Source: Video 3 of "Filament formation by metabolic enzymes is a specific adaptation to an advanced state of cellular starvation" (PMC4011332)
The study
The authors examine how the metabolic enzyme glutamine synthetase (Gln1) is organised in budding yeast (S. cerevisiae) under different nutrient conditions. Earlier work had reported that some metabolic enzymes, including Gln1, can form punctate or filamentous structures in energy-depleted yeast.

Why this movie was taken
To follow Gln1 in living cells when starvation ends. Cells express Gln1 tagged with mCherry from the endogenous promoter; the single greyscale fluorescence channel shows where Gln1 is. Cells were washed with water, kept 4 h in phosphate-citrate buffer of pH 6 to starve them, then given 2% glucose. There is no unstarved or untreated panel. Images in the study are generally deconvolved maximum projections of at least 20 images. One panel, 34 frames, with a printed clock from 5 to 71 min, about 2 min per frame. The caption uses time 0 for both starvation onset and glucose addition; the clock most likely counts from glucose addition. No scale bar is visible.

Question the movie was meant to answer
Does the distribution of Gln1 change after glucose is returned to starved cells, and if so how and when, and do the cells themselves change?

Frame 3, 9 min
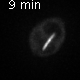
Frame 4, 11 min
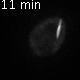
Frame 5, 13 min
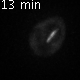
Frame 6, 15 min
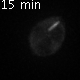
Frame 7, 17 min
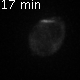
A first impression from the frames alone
The Gln1 rod shortens almost steadily from 9 to 21 min while it also thins, so both end loss and side loss may operate. By eye, the visible rod falls from about half a cell length at 9 min to less than half of that at 21 min, in fairly even steps except for a pause at 15 to 17 min and a larger drop at 17 to 19 min. Over the same period it dims along its whole length. The notes read this as thinning first with a late drop in length. A lag until about 9 min followed by near-constant shortening fits about as well. The distinction matters for mechanism: constant shortening suggests subunits leave filament ends, while a constant fractional loss of signal suggests whole filaments leave a bundle independently. Both could act together, with exposed filament ends staggered along the bundle. Tilt, saturation at 5 to 7 min and a falling detection limit for the tips all blur the length, so this is inference.

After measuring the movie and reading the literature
Enzyme rods both dim and shorten while dissolving
When starved yeast are given sugar again, four of four enzyme rods that could be followed became both dimmer and shorter, and in three of them the dimming was ahead of the shortening at first, but how the material leaves the rod was not tested.

What these movies cannot show should come first: they are maximum projections, so 3D length, bleached marks and filament counts, the tests the proposed mechanism needs, are missing.

Yeast that run out of energy store glutamine synthetase as rods, which the source shows are bundles of laterally associated filaments. The first reader saw the rod in Video 3 shorten almost steadily from 9 to 21 min while thinning, and suggested loss from both ends and sides.

The shortening is real: 17.6 px at 9 min, 12.7 at 17, 7.0 at 21. A copy of the 9-min rod dimmed at constant length still measures 16-18 px in later frames, so fading tips do not explain it. Independent random tilt would give such an ordered decline about once in 10,000 trials, although slow tilting could distort one cell.

'Steady' is not supported. Most of the loss falls in two intervals, 11-13 and 17-19 min, and tilt probably contributes. Brightness per length falls more smoothly. By 9 min it is down 20% while length has hardly changed; at 11 min the measures disagree, with fitted length down 9% but half-maximum width down 24%. Measured width does not narrow, so 'thinning' is inferred from dimming.

Shortening with dimming occurs in 4 of 4 usable rods: the main one, two in Video 4 and one in Video 5. Dimming is ahead at first in 3 of 4; Video 5 is saturated early and cannot be judged. Some measurements go the other way. Later in Video 4 both rods shorten for a time with little dimming, and an uncounted, unstable rod shortened early while brightening, as a turning rod would. In Video 1, during starvation, one rod grows and brightens.

Equal filaments losing only their ends should not dim, and whole filaments vanishing should not shorten the bundle; each simple model fits poorly. A bundle of unequal filaments accounts for both changes, and in a toy simulation end loss alone suffices. Side loss is possible but not required. This part is inference.

The paper shows this cell in Fig 1E with a small remaining filament, and gives mean completion at about 18 min; in what I read it does not measure geometry. IMPDH rods are already known to fade gradually, and a size-dependent lag has been proposed for CTP synthase. What remains new is a small set of length and brightness traces: a modest new case of a known kind of process.

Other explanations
1. Pure end loss from equal full-length filaments: predicts shortening at constant brightness (simulation). Against it: early dimming at held length in 3 of 4 rods. For it: the late Video 4 intervals above. About 7%.
2. Loss of whole filaments only: predicts dimming at constant length. Against it: real lengths fall well below the constant-length control (main rod only). Random loss from unequal filaments could shorten the bundle late. About 12%.
3. Tilt or tip detection as sole cause: pasted-rod control was run for 1 of 4 rods. Independent-tilt P 0.0001, 0.00025, <0.00005, 0.00005 in 4 of 4, but that test assumes a new orientation each frame, used Video 4 upper only to 26 min and Video 5 from 30 min without the 48-52 min fits. Tilt probably makes some steps and could hide early shortening. About 5%.
4. Severing or splitting: one rod pair in a Video 4 cell appears parallel at 20 min and separate at 26 min; overlap of two rods explains it equally. About 10%.
5. Bleaching: slow whole-field loss. About 1%. The rest is unassigned.

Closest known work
Nearest: PMC4011332 (source, opened, passages): same cells; gives dissolution, total time, bundle structure and growth geometry. Left as new: length and per-length signal traces for 4 rods, and the early lead of dimming in 3 of them.
PMC6220823 (opened, disassembly and FRAP sections): IMPDH cytoophidia in HeLa gradually fade, intensity plotted; FRAP recovers evenly with no change in length of the unbleached ends. Other enzyme, other cells; so gradual loss of signal along a rod is not new in kind.
PMC8641951 (opened, passages): yeast CTP synthase Ura7 bundles dissolve over about 30 min; proposes bundle size gives a depolymerization lag; no rod length against intensity in passages read.
PMC7358136 (opened, passages): yeast eIF2B bundles dissolve in under 10 min; no dissolution geometry in passages read.
PMC12154648 (opened, passages): theory of monomer loss against severing in bundles.
PMC4232767 (opened, passages): fission yeast cytoophidia, mainly inheritance.

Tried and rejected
My earlier wording of a roughly constant fractional dimming rate as a general feature is dropped: it fits the main rod (R2 0.99, but a straight line gives 0.98), while Video 4 signal nearly plateaus during parts of the shortening. A claim that length holds to 11 min is cut back to 9 min because half-maximum width disagrees at 11 min. Free-width fits at 19-21 min failed. A check fits for the Video 4 upper rod from 26 min on jumped to a neighbouring rod, so those values and the regression are discarded; a check is used to 26 min, with a visual check to 38 min. Two other Video 4 boxes were unstable and not counted; the far-right one was 14.9 px at 11 min and 6.7 px at 14 min, an abrupt fall. Video 5 is saturated to 32 min and its 48-52 min fits are suspect; its signal also rises between 50 and 54 min (233 to 322) where the rod is faint and short. Video 1 lengths vary with tilt and saturate, so growth and dissolution were not compared quantitatively.

